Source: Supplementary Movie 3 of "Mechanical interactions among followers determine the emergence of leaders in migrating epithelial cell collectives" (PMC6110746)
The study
The authors grow sheets of epithelial cells in culture, let them migrate into free space as a model of wound healing, and ask how leader cells arise at the wound margin. They define leader cells as margin cells with a large lamellipodium that move ahead of the others (followers). Most experiments release a sheet from a removable confinement; others scratch a confluent sheet.

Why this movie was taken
It is one of two movies of the scratch assay, an uncontrolled wound used for comparison with the confinement-release assay. A confluent monolayer of MDCK (dog kidney epithelial) cells expressing LifeAct, an actin label, is scratched; no drug or siRNA is mentioned. Left: phase contrast. Right: the GFP channel of the same field, apparently in inverted grey (darker meaning more signal; cell-free areas white). The printed clock runs from 00:00 to 21:45, probably hours:minutes. The first frame shows no obvious gap, so the scratch was probably made after it. No scale bar is visible in the frames seen.

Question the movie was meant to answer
How does the margin of a scratched monolayer change over time, and do leader cells appear there, when and where?

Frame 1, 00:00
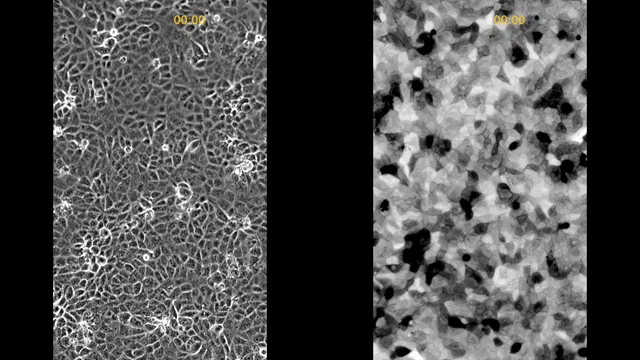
The system is a sheet of MDCK kidney epithelial cells, in which each cell is held to its neighbours by cadherin junctions tied to contractile actin and to the substrate by integrin adhesions. In a closed sheet of this kind, neighbours on every side restrain protrusion and crowding slows movement and division. A scratch will remove that restraint on one side. From other work, margin cells then activate Rac and Arp2/3 to push out lamellipodia, while actomyosin cables along the edge can hold it back; a leader must break forward while still coupled to followers. Unlike lifting off a confinement, scratching also tears cells and leaves an irregular, damaged edge, so the test is whether and where leaders arise from it.

For now the epithelium is intact: phase contrast shows polygonal cells packed edge to edge, with no margin and no leaders. Packing is uneven, and the scattered phase-bright round cells are probably dividing, dying or being extruded. LifeAct signal varies greatly between adjacent cells, most likely reflecting unequal expression of the probe, plus rounding in some, rather than different amounts of actin. The palest patches are mostly low expressors, since phase contrast shows continuous cells across the field.

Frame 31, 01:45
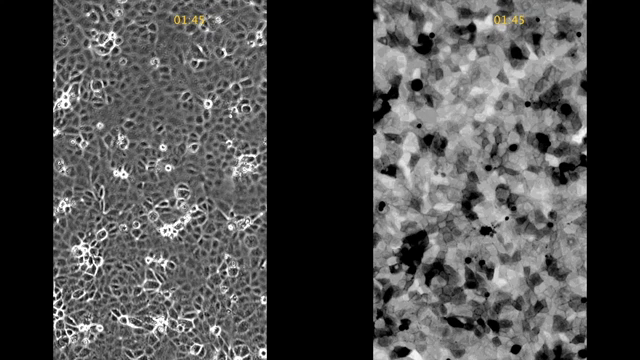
The epithelium is still closed and nearly static, so this interval shows resting turnover rather than a wound response. Most cells keep the same neighbours and barely change position for 1 h 45 min, as expected of a crowded sheet whose junctions and lack of free space restrain movement.

The clearest activity is local. Several strongly LifeAct-positive cells round up or break into small bodies within tens of minutes. One below the middle of the field becomes a ragged cluster ringed by fragments, with phase-bright debris at the same site, and one near the left edge fragments and then condenses to a compact remnant. This fits apoptosis with extrusion, although smooth round cells could instead be in mitosis. No hole persists where these cells are lost, so neighbours probably seal beneath them; in other epithelia, contractile actin rings do this.

Phase-bright borders have faded across the sheet, perhaps through cell flattening, but a focus shift could do the same. With no margin yet, leaders cannot be assessed.

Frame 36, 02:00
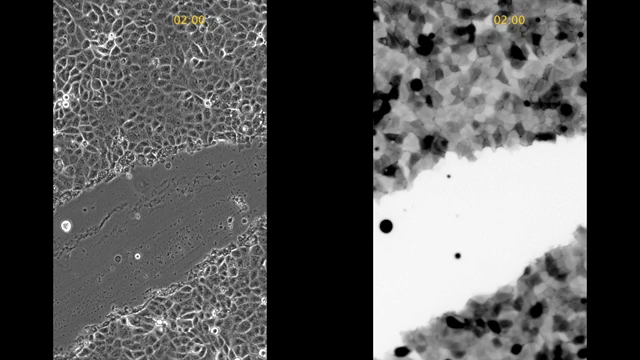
The scratch has removed a broad diagonal band of epithelium within this 15-minute step, giving the surviving cells two free margins. This was mechanical removal rather than migration: bright LifeAct cells well back on both sides sit where they were, while the strongly labelled cluster and the ragged, probably apoptotic one in the path are gone. The distant sheet therefore shows no large recoil, so its junctions and substrate adhesions still hold.

Both margins are jagged and scalloped at cell scale, suggesting tearing partly along cell junctions, and phase contrast shows a granular rim of probably damaged cells and debris. Rounded LifeAct-positive bodies in the gap are probably detached cells or fragments. In other scratched epithelia, ATP release, calcium waves and ERK activation follow within minutes; none is reported here.

No large lamellipodium or leader is visible; the small bumps look like torn outlines. Phase-bright borders have returned even far from the wound, so their earlier fading was probably focus rather than flattening.

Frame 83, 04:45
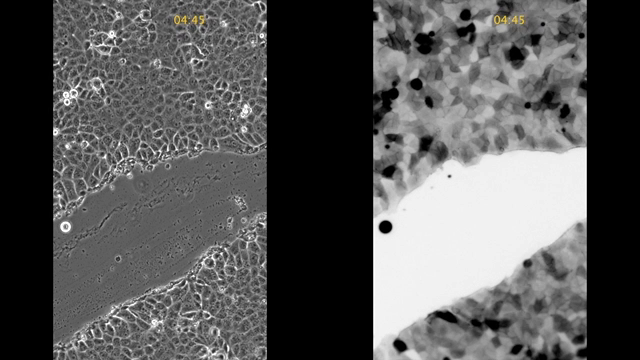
The wounded sheet is repairing and tightening its edge before it migrates in earnest. The torn scallops of the upper margin merge within about 75 minutes, while the lower margin smooths more gradually until 04:45. Each margin moves forward by a little over half a cell diameter on average, but about two-thirds of that comes in the first hour and the pace then drops. Strongly LifeAct-positive cells well back hardly move, so this is probably early spreading of the first rows into the freed space rather than movement of the whole sheet.

A thin LifeAct line now follows stretches of both margins, and at the smoothest part of the upper margin a cell has stretched along the edge. This suggests a multicellular actin cable, probably contracted by myosin, that straightens the edge and restrains protrusion; folded membrane could contribute to the line. One notch in the upper margin persists, so smoothing is incomplete.

A LifeAct-rich cell at the lower margin rounds up and stays in place; mitosis, death or simple loss of adhesion cannot be told apart yet. No cell has a large lamellipodium ahead of its neighbours, so no leader has emerged 2 h 45 min after the scratch.

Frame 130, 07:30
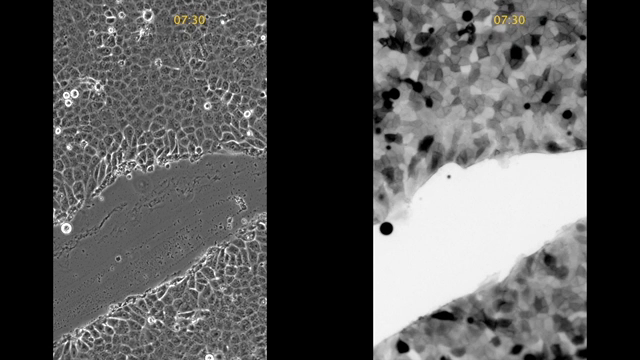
The wound margin is starting to switch from tightening to protruding, though only in patches. At 04:45 both edges were mostly smooth. By about 05:15 to 05:30 small, thin, weakly LifeAct-labelled extensions appear at the left end of the upper margin and at several places on the lower margin, and by about 06:45 small ruffles follow mid-way along the upper margin. They are probably lamellipodia, dim because they are thin, built by Rac- and Arp2/3-driven actin branching where the edge cable is weak or interrupted. The left patch and one lower patch broaden by 07:30, whereas another lower patch withdraws, so protrusion is reversible. The smooth right part of the upper margin keeps its actin line and scarcely advances, consistent with restraint by the cable.

Behind the left upper and lower margins, cells elongate toward the gap, so polarization probably extends into the followers through tension on their junctions. Strongly labelled cells deeper in the sheet stay nearly in place. The LifeAct-rich cell that had rounded at the lower margin spreads again by about 06:30 without visible daughters.

Far from the wound, a round, strongly LifeAct-positive cell surrounded by radially pointing neighbours turns ragged and sheds material from 06:45 to 07:30, so normal cell loss, probably apoptotic extrusion, continues during repair.

The left patch, now locally ahead, is the best leader candidate 5.5 h after scratching, but no single leader cell is clear.

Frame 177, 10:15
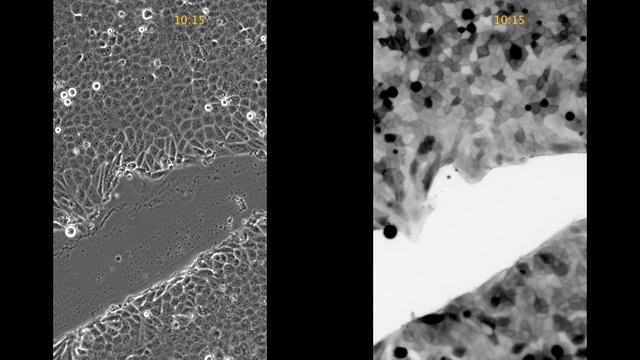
Collective migration is now concentrating at two sites on the upper margin while the rest of the edge stays restrained. The left patch has grown into a tapered, multicellular finger. By about 08:45 it carries a broad, thin lamellipodium, which keeps ruffling as the tip moves on by roughly a cell diameter. Elongated cells trail behind, still connected, so this is the first convincing leader-like site, nearly 7 h after the scratch; whether one cell or several form the tip is unclear.

A second lobe pushes out mid-margin between about 07:45 and 09:15, then stops and becomes rounder and smoother. The edge between the two sites bows inward, as expected of an actin cable under tension, though unequal advance alone could produce that curve. In other MDCK gaps, concave edges with a contracting cable advance fastest (PMC4510701), yet this notch moves by only about a quarter of a cell diameter, so strong purse-string closure is not evident here.

The lower margin's small lamellipodia did not mature: they flatten into a nearly straight edge by about 09:15. Early protrusion therefore does not guarantee leadership; followers' pull or local cable strength may decide which sites persist, but neither is measured here.

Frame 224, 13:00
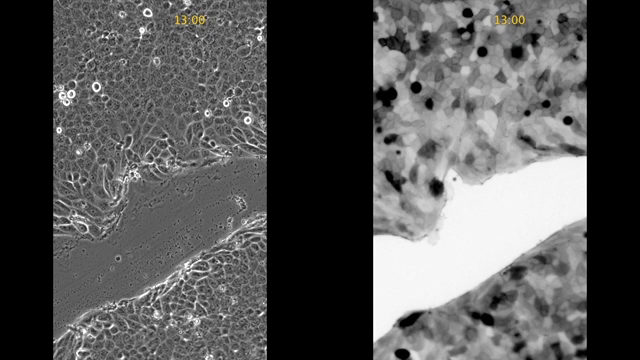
The leader-like finger keeps advancing only slowly and in steps, while it broadens and moves its point of protrusion. Its tip gains about one cell diameter toward the opposite margin over 2 h 45 min, with a pause from about 11:00 to 12:30. Thin lamellipodia ruffle along its right flank from about 10:30 and carry that flank outward by one to two cell diameters; by 13:00 the old taper is blunt and a small new protruding tip lies to its side. The left flank stays smooth, bordered by a thin LifeAct line, and phase contrast shows cells beside it lying along the edge. Probably a contractile cable restrains that side while Rac-driven protrusion persists on the other. Leadership therefore stays with the finger but not with one fixed part of its edge.

A strongly LifeAct-positive cell on the right flank shortens and rounds by 12:30, through mitosis, death or loss of adhesion; meanwhile the flank beside it still advances.

The mid-margin lobe flattens a little at its front by about 12:00 but remains a rounded bulge at 13:00, and the notch beside it hardly moves. The lower margin barely advances: a bright edge cell stretches along it by 11:00 and puts out a small spiky protrusion until about 11:30, then thickens again without leading.

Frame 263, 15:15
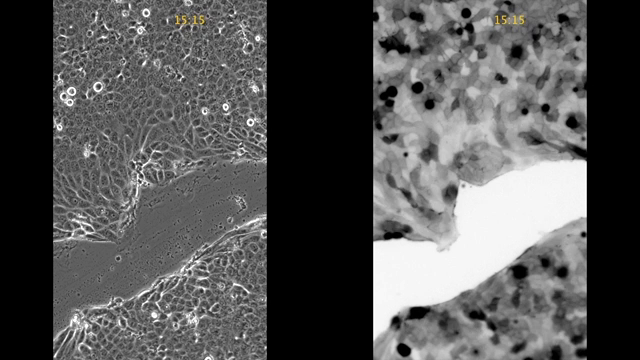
The leader-like finger has refocused its protrusion on the tip and keeps crossing the wound. Lamellipodial activity along its right flank gives way to a smooth, LifeAct-lined border by about 14:30, while thin ruffles persist at the tip, which narrows again by 15:15. With both flanks smooth, actin cables probably suppress side protrusions; in MDCK wounds, cable forces are reported to resist a finger while its tip crawls (PMC4510701). The tip gains about another cell diameter and alone narrows the gap ahead of it by about a fifth, because the facing lower margin hardly moves. Elongated cells fan out behind it, consistent with followers aligning along the direction of pull.

The strongly LifeAct-positive cell on that flank stays rounded until about 14:45, then becomes paler and longer without visible daughters, so it has most likely re-spread.

Beside the finger, the notch partly fills while the mid-margin cells form a compact, smooth-edged dome that does not advance, perhaps through local contraction or crowding. The lower margin remains mostly static apart from brief fine ruffles on its right part from about 13:30; cells at its left end taper toward a shared point, but no clear leader emerges.

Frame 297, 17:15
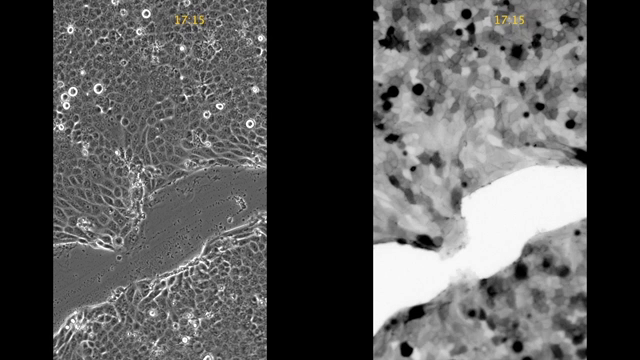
The lower margin has switched from restraint to protrusion and now has its first convincing leader-like site, about 15 h after the scratch. Small ruffles appear along its formerly smooth edge by about 16:15, become a distinct lamellipodium by 16:45, and spread into a broad, weakly LifeAct-labelled sheet facing the upper finger. Phase contrast shows elongated cells fanning back from it, suggesting followers are coupled to the pull, while strongly labelled cells deeper in stay put. Farther right, brief ruffles precede a smooth, stepped edge, so activation is local. Local cable weakening, pushing from behind or a cue from the finger could explain it; facing the finger does not show which.

The finger's lamellipodium broadens from 15:45 and advances toward the opposite margin by less than a cell diameter, then makes little further headway after about 16:00 to 16:45. Strongly labelled cells slide tipward along its smooth left flank. The gap there shrinks to about one cell diameter, without clear contact, and the new lower lamellipodium supplies about two-thirds of that narrowing. The mid-margin dome flattens into a smooth arc as its cells spread and pale, so its compaction was reversible.

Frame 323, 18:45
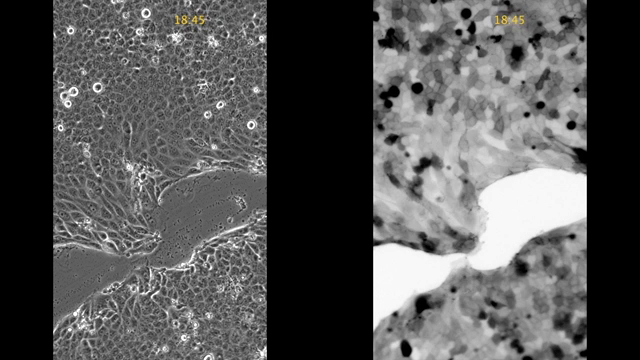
The epithelium is beginning to close the wound by meeting at one point, where the two leader-like sites converge. A pale lamellipodial strand from the lower margin touches, or nearly touches, the finger by 18:45, though a stable junction cannot be confirmed. Until about 18:00 the distance across hardly changes: the lower protrusion ebbs and the finger slides sideways along the gap. Both edges then move toward each other by similar amounts, so both contribute to the meeting.

Over the whole interval the finger shifts along the gap by one and a half to two cell diameters, about twice its movement across. Its earlier small protrusion toward the lower margin withdraws, while ruffling lamellipodia reappear along the right flank by 17:45, so the restraint there was reversible. The strongly LifeAct-positive cells on the left flank lag behind the tip and become paler. At the tip itself a cell gains dense, parallel LifeAct bundles by about 18:15, pointing in the direction of movement; they are probably contractile stress fibres, which suggests stronger pulling at the front. Elongated followers point the same way, probably coupled through their junctions.

The left flank and the mid-margin arc stay smooth and concave, consistent with cables under tension. Ruffling persists beside the meeting point, so contact has not yet visibly stopped protrusion.

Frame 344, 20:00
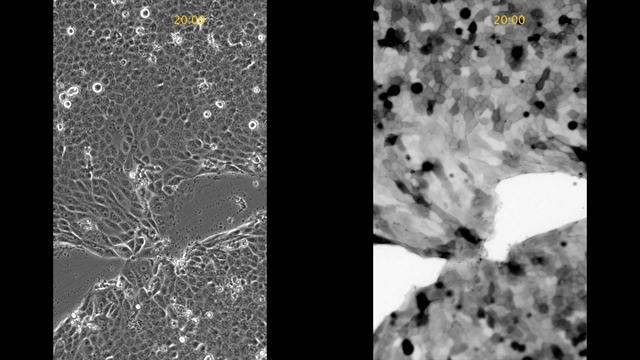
The wound is now closing by fusion of its two margins. The tentative contact at 18:45 becomes a persistent bridge by about 19:00 and widens to several cells by 20:00, splitting the gap into two openings. Its persistence while both sides move suggests that the sheets adhere, probably through new cadherin junctions, though no junction marker is shown.

The bridge widens in both directions. On its right, the finger's ruffled flank keeps advancing and narrows the adjoining corner; on its left, the corner retreats with a smoother outline. Lamellipodial crawling probably drives the first, while zippering or cable contraction could aid the second.

At the former tip, a clear free lamellipodium is no longer visible between the joined sheets, so leadership there is ending as free space disappears, consistent with contact inhibition of protrusion. Just behind it, strongly LifeAct-positive cells stretch toward the bridge by 19:30 and then bunch together, perhaps under compression or contraction. The mid-margin arc stays smooth and moves little.

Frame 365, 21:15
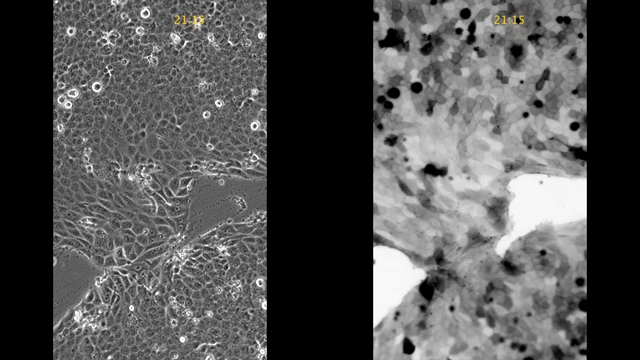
The joined margins are now consolidating into one continuous epithelium as the bridge lengthens along the seam. Most of the left-hand extension comes after 20:30, when that corner closes by about one and a half cell diameters with smooth edges and a strongly LifeAct-positive cell from the lower sheet draws up to it. This fits zippering, with new junctions forming where the margins meet, perhaps aided by cable contraction.

On the other side, the finger's flank advances with small ruffles and pinches the gap into a narrow slit whose end hardly moves, so crawling seems to matter more there. Just beside that end, lower-sheet cells are drawn out in a rosette around a phase-bright knot next to a strongly LifeAct-positive cell. They are probably pulled or crowded toward a contracting point on the seam, though force is not measured.

The strongly labelled cells bunched at the former tip pale and spread by 20:30 to 20:45, so their compaction was brief. Cells in the bridge then lie elongated along the seam, crossed by thin LifeAct-rich strands, suggesting that tension now runs through the joined tissue. The former tip shows no free lamellipodium, which supports leadership ending at contact. The mid-margin arc remains smooth and nearly stationary, so closure stays local.

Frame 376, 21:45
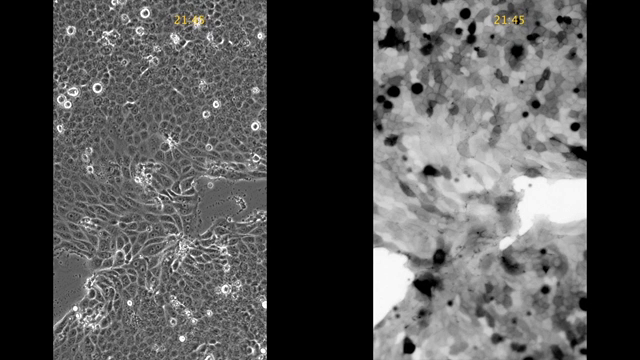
The wound is still closing outward from its junction when the movie ends, 19 h 45 min after the scratch. The left-hand corner fills steadily, by almost a cell diameter in 30 min, and turns from pointed to blunt as lower-sheet cells, including the strongly LifeAct-positive one, spread into it. Cell advance therefore contributes here as well as the zippering I favoured at 21:15. On the other side, the finger's ruffled flank continues crawling, the lower margin opposite it puts out its own thin lamellipodium, and together they nearly pinch off the end of the slit.

A strongly labelled cell in the bridge compacts and rounds by 21:45; mitosis, death or brief rounding cannot be separated. Farther back in the upper sheet, a phase-bright, puckered cell appears only in the last frame, with a slight local LifeAct increase and neighbours pointing toward it, possibly an extrusion starting.

Overall, leaders arose late and locally: one finger from about 7 h and a briefer lower site near 15 h. Their free lamellipodia disappeared where the margins joined, while most of the remaining margin protruded only briefly or stayed smooth. Cable restraint could explain this, but myosin and tension were not measured.

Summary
MDCK cells form a sheet in which junctions couple neighbours and actin can either push the edge forward as lamellipodia or hold it back as contractile cables. Until 01:45 the sheet is closed and nearly static, with local cell loss. The scratch, made by 02:00, leaves two torn margins. By 04:45 these are smoother, partly lined by LifeAct, and a little over half a cell diameter forward, mostly from the first hour. Small, patchy lamellipodia follow from about 05:15 to 05:30. Most are lost, but one on the upper margin becomes a multicellular finger by about 08:45. It crosses the gap slowly, pausing at about 11:00 to 12:30 and again after 16:00 to 16:45, and then slides along the gap. A lower-margin protrusion forms between about 16:15 and 17:15 and supplies about two-thirds of the narrowing there from 15:15 to 17:15. The two meet at about 18:45, form a lasting bridge by about 19:00, and close the wound outward from there. Two main openings remain at 21:45, about a sixth of the original gap area in the field. Strongly labelled cells deep in the sheet barely move, so closure came mainly from cells near the edge. Rac-driven protrusion, cable restraint and junction-mediated pulling are inferred.

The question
The movie answers this partly. The margin goes from torn (02:00) to smooth (04:45), then becomes uneven, with one finger, a blunt mid-margin bulge and long smooth stretches (13:00), and finally fuses (18:45 to 21:45). Leader-like sites do appear: one left of centre on the upper margin, about 7 h after scratching, and a briefer one opposite it on the lower margin, about 15 h after. The timing and location of these sites are fairly clear. Whether a single cell leads is not, because the finger's front is multicellular and its cell borders are faint. One field, without tension, myosin or Rac readouts, cannot show why these sites were chosen or how confinement release differs. The paper's other scratch movie shows lamellipodia at several sites within about the first hour and closes fully by 08:45 on its clock, so the late start here is not a fixed property of scratching.

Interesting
First, the two margins of one scratch behave differently. By 15:15 the upper one has advanced by nearly three cell diameters on average and the lower by little more than one. In the paper's other scratch movie both margins advance almost equally, so the asymmetry is not built into the assay. Local density, injury or substrate damage could bias migration. The difference is clear here, but its cause is unknown. Many scratches, with density, damage and traction mapped before protrusion, would test it.

Second, finger flanks alternate between ruffling and a smooth, LifeAct-lined border: the right flank ruffles from 10:30, is smooth by 14:30 and ruffles again by 17:45. Cable and lamellipodium may be interchangeable edge states. I am moderately sure of the switching. In MDCK gaps, lamellipodia favour protruding edges and cables concave ones (PMC4510701), so shape may set the state. Imaging myosin and Rac activity, then cutting the line by laser, would test it.

Third, a strongly LifeAct-positive cell in the upper-left sheet, round but level with its neighbours early on, turns ragged and sheds material at 06:45 to 07:30 amid radially pointing neighbours. It then sits in the same place as a smooth, phase-bright body from about 08:00 to 21:45. It is probably an extruded dying cell stuck on top, yet it keeps its LifeAct signal for nearly 14 h. The sequence is clear, death is inferred; confocal sections with viability and DNA dyes would tell.

